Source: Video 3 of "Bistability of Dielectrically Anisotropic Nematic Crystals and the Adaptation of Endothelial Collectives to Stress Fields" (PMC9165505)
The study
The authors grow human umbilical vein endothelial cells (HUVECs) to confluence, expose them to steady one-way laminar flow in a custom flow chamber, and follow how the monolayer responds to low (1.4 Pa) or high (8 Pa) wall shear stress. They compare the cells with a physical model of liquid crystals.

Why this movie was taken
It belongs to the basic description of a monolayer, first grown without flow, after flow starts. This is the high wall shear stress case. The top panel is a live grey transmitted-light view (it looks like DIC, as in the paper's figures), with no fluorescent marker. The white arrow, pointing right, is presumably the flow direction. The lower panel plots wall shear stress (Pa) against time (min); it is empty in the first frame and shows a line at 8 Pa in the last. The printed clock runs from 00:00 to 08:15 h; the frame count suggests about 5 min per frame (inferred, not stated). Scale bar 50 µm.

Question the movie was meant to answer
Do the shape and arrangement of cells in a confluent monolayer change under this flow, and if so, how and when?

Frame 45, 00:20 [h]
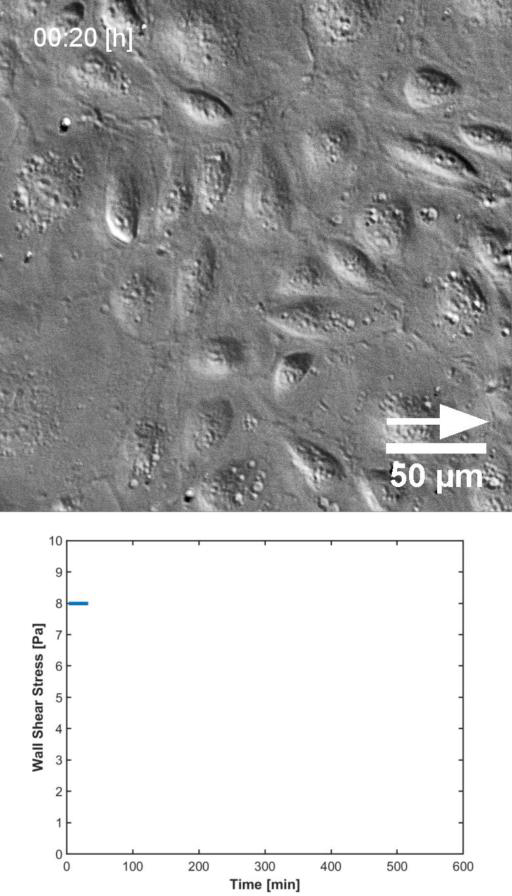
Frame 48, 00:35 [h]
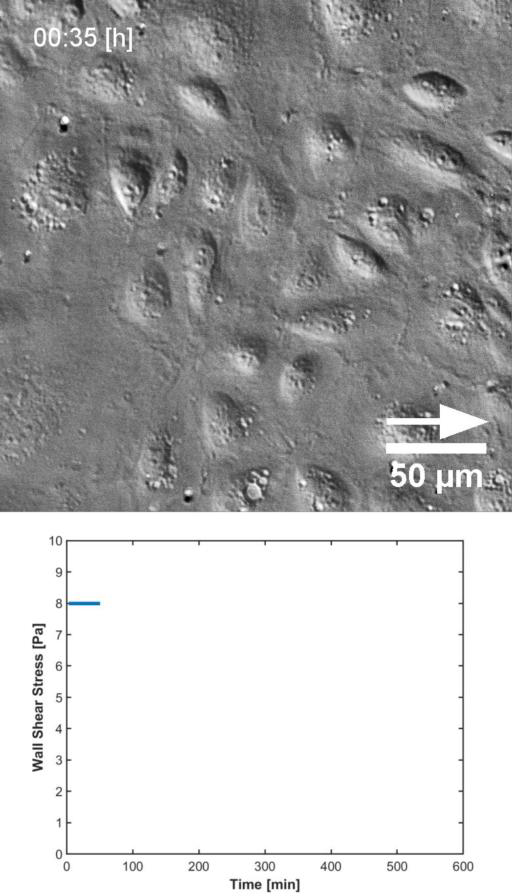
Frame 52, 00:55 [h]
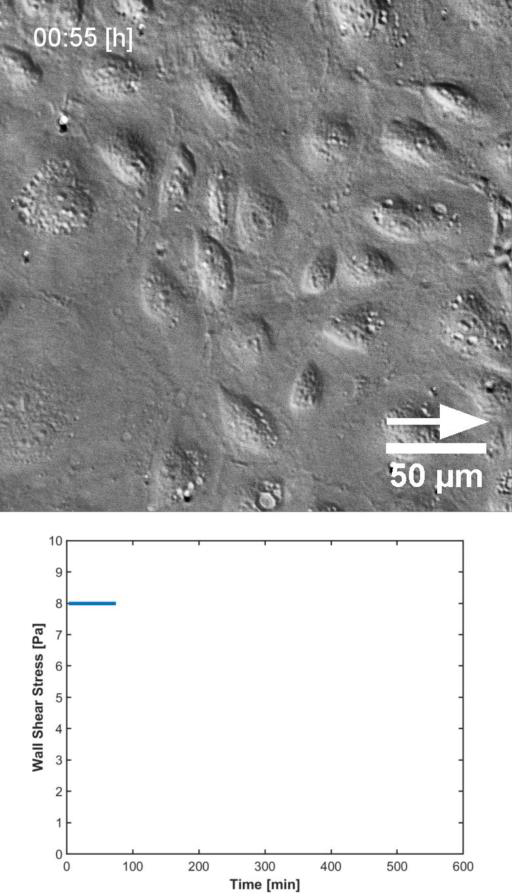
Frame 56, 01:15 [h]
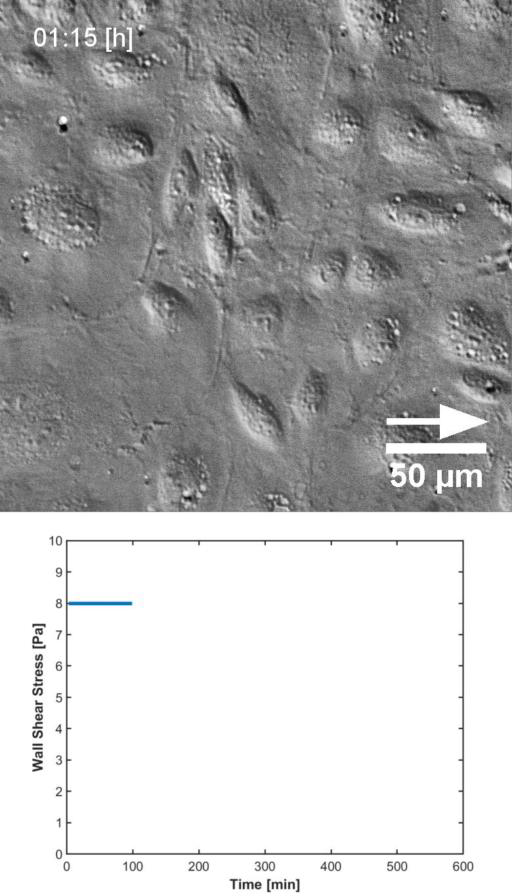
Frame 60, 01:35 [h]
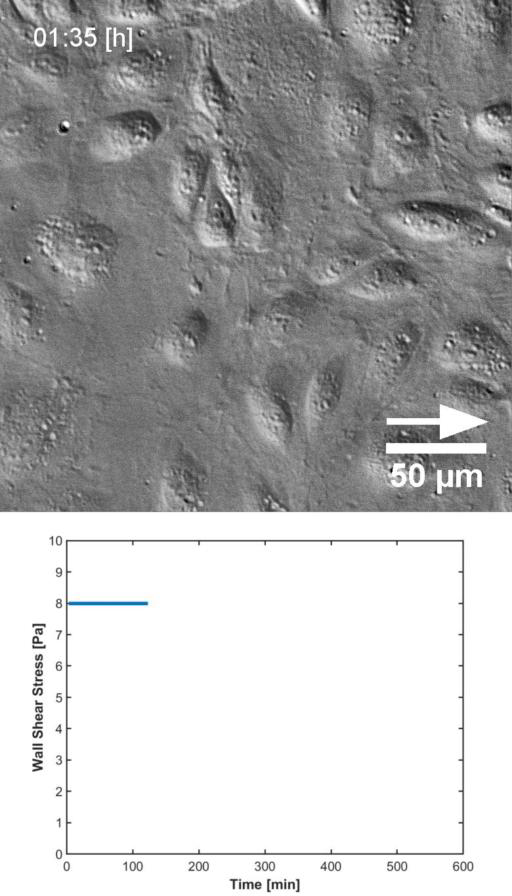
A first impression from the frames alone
Cell bodies drift downstream first, then reverse and travel upstream before the common axis turns. Seen: most bodies lean downstream until about 01:30, then net movement goes against flow from about 01:35 to 05:00, while clear crosswise order appears only after about 03:00. Inference: early nuclear or body displacement by drag may be followed by active upstream polarity, so migration direction and elongation would be controlled separately. The field jump just before 01:35 could have affected the timing.

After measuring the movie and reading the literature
Flow-exposed vessel cells drift downstream, then go upstream
In one movie, 14 of 16 tracked vessel-lining cells moved with a very strong flow for about 75 minutes, and most then crept against it before lining up crosswise, but the only other movie started at that flow strength showed no downstream start.

The missing and adverse tests come first. The only other movie started at 8 Pa does not show a downstream start: all 15 of its sub-regions move upstream over the first 100 minutes. No movie has pre-flow frames of the same field with flow direction, and no nucleus or Golgi is labelled in this movie, so the cause cannot be tested.

What is seen is real in this field. Fixed spots on the substrate give a reference; they drift upstream early, shift as a group at the 01:35 jump, and stay within a few pixels afterwards. Correcting for them enlarges the early downstream motion. Fourteen of sixteen tracked cell bodies move downstream between 00:15 and 01:30, by a median of about 10.5 µm; all 15 mapped sub-regions agree. Motion builds over 15-30 minutes and has nearly stopped before the jump. Afterwards 13 of 16 reliable tracks go upstream, by a median of about 16 µm in up to three hours. The body axis shows no preference until about 02:30 and is clearly crosswise only after 03:00. The first reader's order of events is right, although focus and position change at the jump, so the exact minute of reversal is uncertain.

The upstream half is known. It repeats in the second 8 Pa movie, fits the paper's upstream Golgi polarity, which develops ahead of crosswise alignment, and matches published migration against flow.

The downstream half is one movie out of two. At 1.4 Pa the order is if anything opposite; after a drop to 1.4 Pa, and in sparse cells, motion is downstream with no reversal. In a static monolayer, local groups of cells rarely reach this speed, 7% of box readings in either direction, so chance streaming is uncommon but not excluded. Drag on the nucleus is published, but that displacement takes seconds under an acute force, while this one builds and persists. Published work summarised in a check ties direction to density, with sparse cells going with flow; density was not measured here. The second 8 Pa movie also began with elongated cells and was sampled every 20 minutes, so it is an imperfect control.

The paper plots no displacement in the text and figures examined, subtracts mean velocity and treats speeds below 10 µm/h as stationary, which would hide this motion. Figs 3-5 and supplementary Figs S1-S5 were not viewed.

I judge the observation confirmed in one movie, the two-step mechanism untested, and the result a modest, unreplicated variant of known behaviour.

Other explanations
1) Stage drift, jump or focus change as the whole cause. Against: fixed spots drift the opposite way early and barely move late; slowing starts before the jump. For: the jump coincides closely with the sign change, so the exact minute is uncertain. About 5%.

For the downstream phase, the causes below are rough, untested shares:

2) Drag on nucleus or body (Tkachenko 2013). For: direction, high shear, start within minutes. Against: builds over 15-30 min and continues, rather than a jump; absent in S6 at the same stress; no nuclear marker. About 25%.

3) Local streaming that flow did not cause. For: one small field, no pre-flow frames, absent in S6. Against: speed rises after onset; in static S1, 250 µm boxes have a 5-95% range of ±6.4 µm/h relative to the frame, and 7% of 380 box readings reach 8 µm/h in either direction over a single 15-min interval, so a sustained 8 µm/h stream would be uncommon but possible. About 25%.

4) Active migration with flow, depending on density or starting state. For: PMC13731646 summarises work in which sparse lymphatic endothelium goes with flow and confluent goes against it; in sparse S4, 75-91% of moving blocks go downstream (not fiducial-corrected); S3 has a spread-out region and S6 starts denser and elongated. Against: density not measured; S3 reverses without a measured density change. About 30%.

5) S6 is an imperfect control (oblique elongated start, 20-min sampling, different magnification), so its negative result is not final.

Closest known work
Nearest opened: PMC3798183 (Tkachenko 2013, passages). Same: confluent endothelium; drag proposed to move nuclei downstream and so set upstream polarity; an acute large force moved nuclei 8 µm on average in under 5 s. Differs: nucleus relative to Golgi, lower shear in the flow experiments; no reversal of whole-body travel in the passages read.

PMC13731646 (passages). Same: same cells tracked before, during and after flow; they migrate against flow rapidly after onset; it also reports earlier work in which direction depends on density and cells turn perpendicular above a shear threshold. Differs: microvascular cells, shear gradients; no initial downstream phase in the passages read.

PMC9165505 (source, opened): polarity precedes crosswise alignment.

Abstract only: PMC4798962 (migration against flow), PMC5310897 (osteoblast response prominent for about 30 min after onset).

LEFT AS NEW: only the slow downstream displacement before upstream travel, in one field. I did not find it in about eight searches' worth of leads, which is a limited search.

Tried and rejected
Camera dust as reference: rejected. Jump as whole cause: rejected.

Measurements against a general claim:
S6 (8 Pa): mean -2.1 to -0.8 px per 20 min in the first seven intervals, 15 of 15 sub-regions upstream, fiducials steady to about 0.4 px; weakly downstream after about 4.5 h.
S2 (1.4 Pa): after correction slightly upstream, then weakly downstream, the opposite order.
S5 (8 to 1.4 Pa): steady downstream, median +0.6 to +1.2 px/frame for 11 h, fiducials within about 1 px; shows the method can detect sustained downstream motion, and that the direction after a drop differs.
S4 (sparse cells, 1.4 then 7.5 Pa): downstream throughout, 75-91% of blocks, no reversal; not fiducial-corrected.
S1 (static): no flow arrow; box speeds relative to frame median spread ±6.4 µm/h (5-95%), 7% at or above 8 µm/h; whole-frame drift not corrected, so net direction was not tested.
Within S3: 2 of 16 early tracks upstream, 3 of 16 later tracks not upstream, 1 of 18 later sub-regions positive.

